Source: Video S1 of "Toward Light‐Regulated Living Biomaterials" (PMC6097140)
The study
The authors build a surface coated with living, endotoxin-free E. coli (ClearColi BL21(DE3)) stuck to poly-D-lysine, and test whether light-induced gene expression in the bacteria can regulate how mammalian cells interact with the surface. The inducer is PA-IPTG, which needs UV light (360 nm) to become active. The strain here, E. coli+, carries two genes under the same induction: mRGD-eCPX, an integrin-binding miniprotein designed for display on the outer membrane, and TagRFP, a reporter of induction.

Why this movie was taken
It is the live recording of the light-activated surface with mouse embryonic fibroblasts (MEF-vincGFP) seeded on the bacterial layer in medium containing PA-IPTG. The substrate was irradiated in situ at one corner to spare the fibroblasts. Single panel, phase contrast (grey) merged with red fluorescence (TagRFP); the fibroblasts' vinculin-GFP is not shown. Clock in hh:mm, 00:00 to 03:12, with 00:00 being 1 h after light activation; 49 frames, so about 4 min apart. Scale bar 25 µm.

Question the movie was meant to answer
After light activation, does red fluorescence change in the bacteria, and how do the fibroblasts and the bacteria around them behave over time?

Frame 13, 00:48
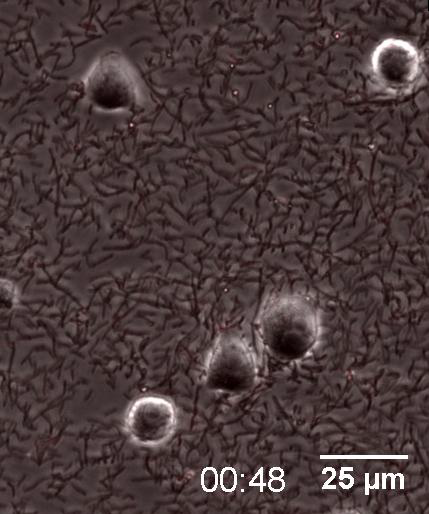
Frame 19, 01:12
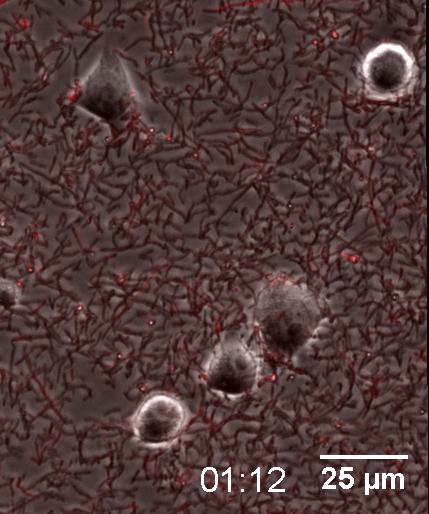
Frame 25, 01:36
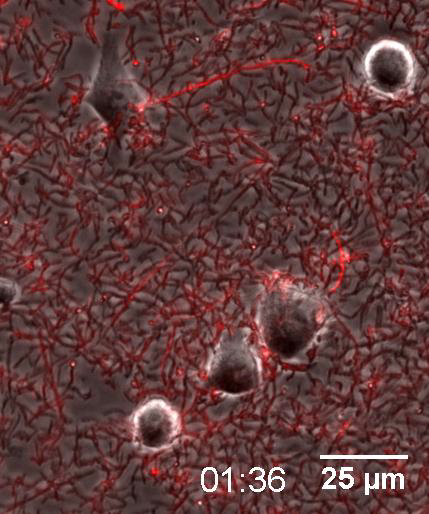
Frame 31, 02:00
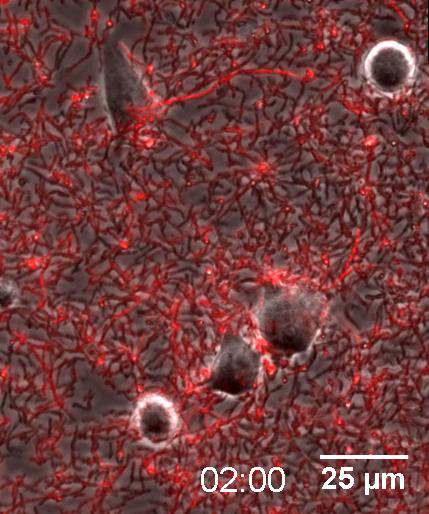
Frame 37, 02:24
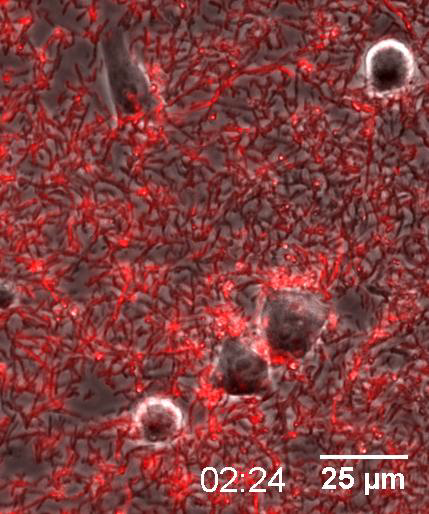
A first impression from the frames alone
The only fibroblast that fully polarises is the one beside the sparsest carpet. Seen: ground beside and above the upper left cell has few rods from the start and stays patchy. This cell becomes a long spindle, with its upper process running past this open ground. Cells on denser carpet become only teardrops or triangles, or stay round. Inference: exposed substrate may favour durable spreading more than bacterial ligand, or dense rods may be a steric or mechanically weak layer. This predicts a best bacterial density rather than 'more bacteria, more adhesion'.

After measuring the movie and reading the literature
The one spindle-shaped fibroblast sat beside sparse bacteria
One of five fibroblasts on a bacterial carpet became a spindle, and it did start on the sparsest ground, but of the two cells beside equally bare patches one stayed round, and the first cell to flatten sat on dense carpet, so the movie does not show that bare ground drives spreading.

The test this idea needs, many cells over several bacterial densities with and without ligand, cannot be run on one movie of five cells. What could be tested came out mostly against it.

The sighting itself is correct. One of five fibroblasts becomes a spindle, and it started on the sparsest ground: rod cover 0.25 against 0.28-0.34, lowest in all nine settings. The recording is steady. The cell flattens at frame 12, sends a process up through the gap and reaches an aspect ratio of about 3; the middle two stay near 1.1-1.4 and two remain round (hand outlines).

The inference does not follow. Two cells border large bare patches. One is the spindle; the other, at lower left, has as much open ground (more in 9 of 15 settings, less in 6) and never flattens. The first cell to flatten is the middle one, on dense carpet. The middle right cell, also on dense carpet, reaches a similar area at frame 25 (287 versus 263 um2), though it later contracts. All three flattening cells first extend up the image, one of them into its densest sector, so the spindle's heading need not be guidance by the gap; phase shading may exaggerate this. The spindle's lower end lies on rods and gathers red ones.

Some measurements favour the reader. Cover and final elongation correlate in the predicted direction (rho -0.46, p 0.43, n=5), the spindle ends largest, and its bare patch is emptier than the lower left cell's by a simple box. Five cells cannot settle it, and one in five is the chance that a lone spindle is also the sparsest-sited.

The paper neither states nor plots bacterial cover against fibroblast shape, and Figure 3a shows only the three lower cells. Its cover plots contain no fibroblasts. Its scrambled-ligand panels show fibroblasts flattened in bacteria-free patches and one elongated outline (Figs 3c, S4e-f, S5b), so spreading without bacterial ligand is already visible in print. Nearest outside work: serum permits spreading on ligand-free bacteria (PMC4763179), and particle-covered glass delays focal adhesions (PMC7534277).

Seen: one cell elongating through a gap that was there first. Untested: whether the gap caused it, whether dense rods hinder, and whether a best density exists. My judgement is ordinary variation between cells (about 0.65), with bare-ground anchorage a weaker rival (about 0.2).

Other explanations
1. Bare poly-D-lysine with serum gives durable anchorage while rods are pulled loose: about 0.2. For: scrambled-ligand (E. coli-) cells flatten in bacteria-free patches (Figs 3c, S4e-f) and one outline is elongated (S5b); the paper says traction exceeds bacterial attachment; UL fits. Against: LL has equal gaps and stays round; M flattens first on dense ground; E. coli+ cells spread in Fig 3b.
2. Dense rods as steric or soft barrier: about 0.05. For: M and MR never elongate, UR stays round on dense ground. Against: M and MR flatten there, MR at frame 25 to 287 um2 versus UL 263.
3. Neighbours: M and MR nearly touch, UL is isolated: about 0.07. Against: UR is isolated yet round.
4. Local induction: about 0.03. Red around UL at frame 20 is 25.2, elsewhere 25.9-28.6: UL is lowest but the gap to LL is small.
A best bacterial density has no test in this movie.

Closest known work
Nearest opened: PMC6097140 (source): fibroblasts spread on and gather mRGD bacteria, and also flatten without ligand between bacteria; density never varied against shape.
PMC4763179 (passages opened): hMSCs round on ligand-free L. lactis at 3 h, spread on fibronectin-displaying L. lactis, all spread at 1 day with serum. Same: living ligand carpet, ligand-free spreading in serum. Differs: species; no gap-by-gap comparison in the passages read.
PMC7534277 (passages opened): dermal fibroblast focal adhesions delayed on a nanoparticle-covered side (47%) versus smooth. Differs: 40 nm inert particles.
PMC3172284 (passages opened): U2OS spreading at 1.5 h not different with adhering bacteria. Differs: far sparser bacteria, no ligand.
PMC5043376, PMC10436245 (abstract openings only, not opened): RGD tether length, RGD density.
Left as new: one cell elongating through a pre-existing gap in an mRGD carpet, without evidence that the gap caused it.

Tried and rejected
Drift or splicing: none. Halo bias: present close to cells; order of the two sparsest cells unchanged with a wider mask. Gap measure at one setting only: replaced by 15 settings. Gap cover beside UL over time: dropped, because the cell edge and halo enter the box. Late registration to frame 1: false peaks. Near-maximal red pixels rise to 4.6% by the end, so green was used for shape and cover. Guidance by direction of first extension: not supported, all three extend the same way.

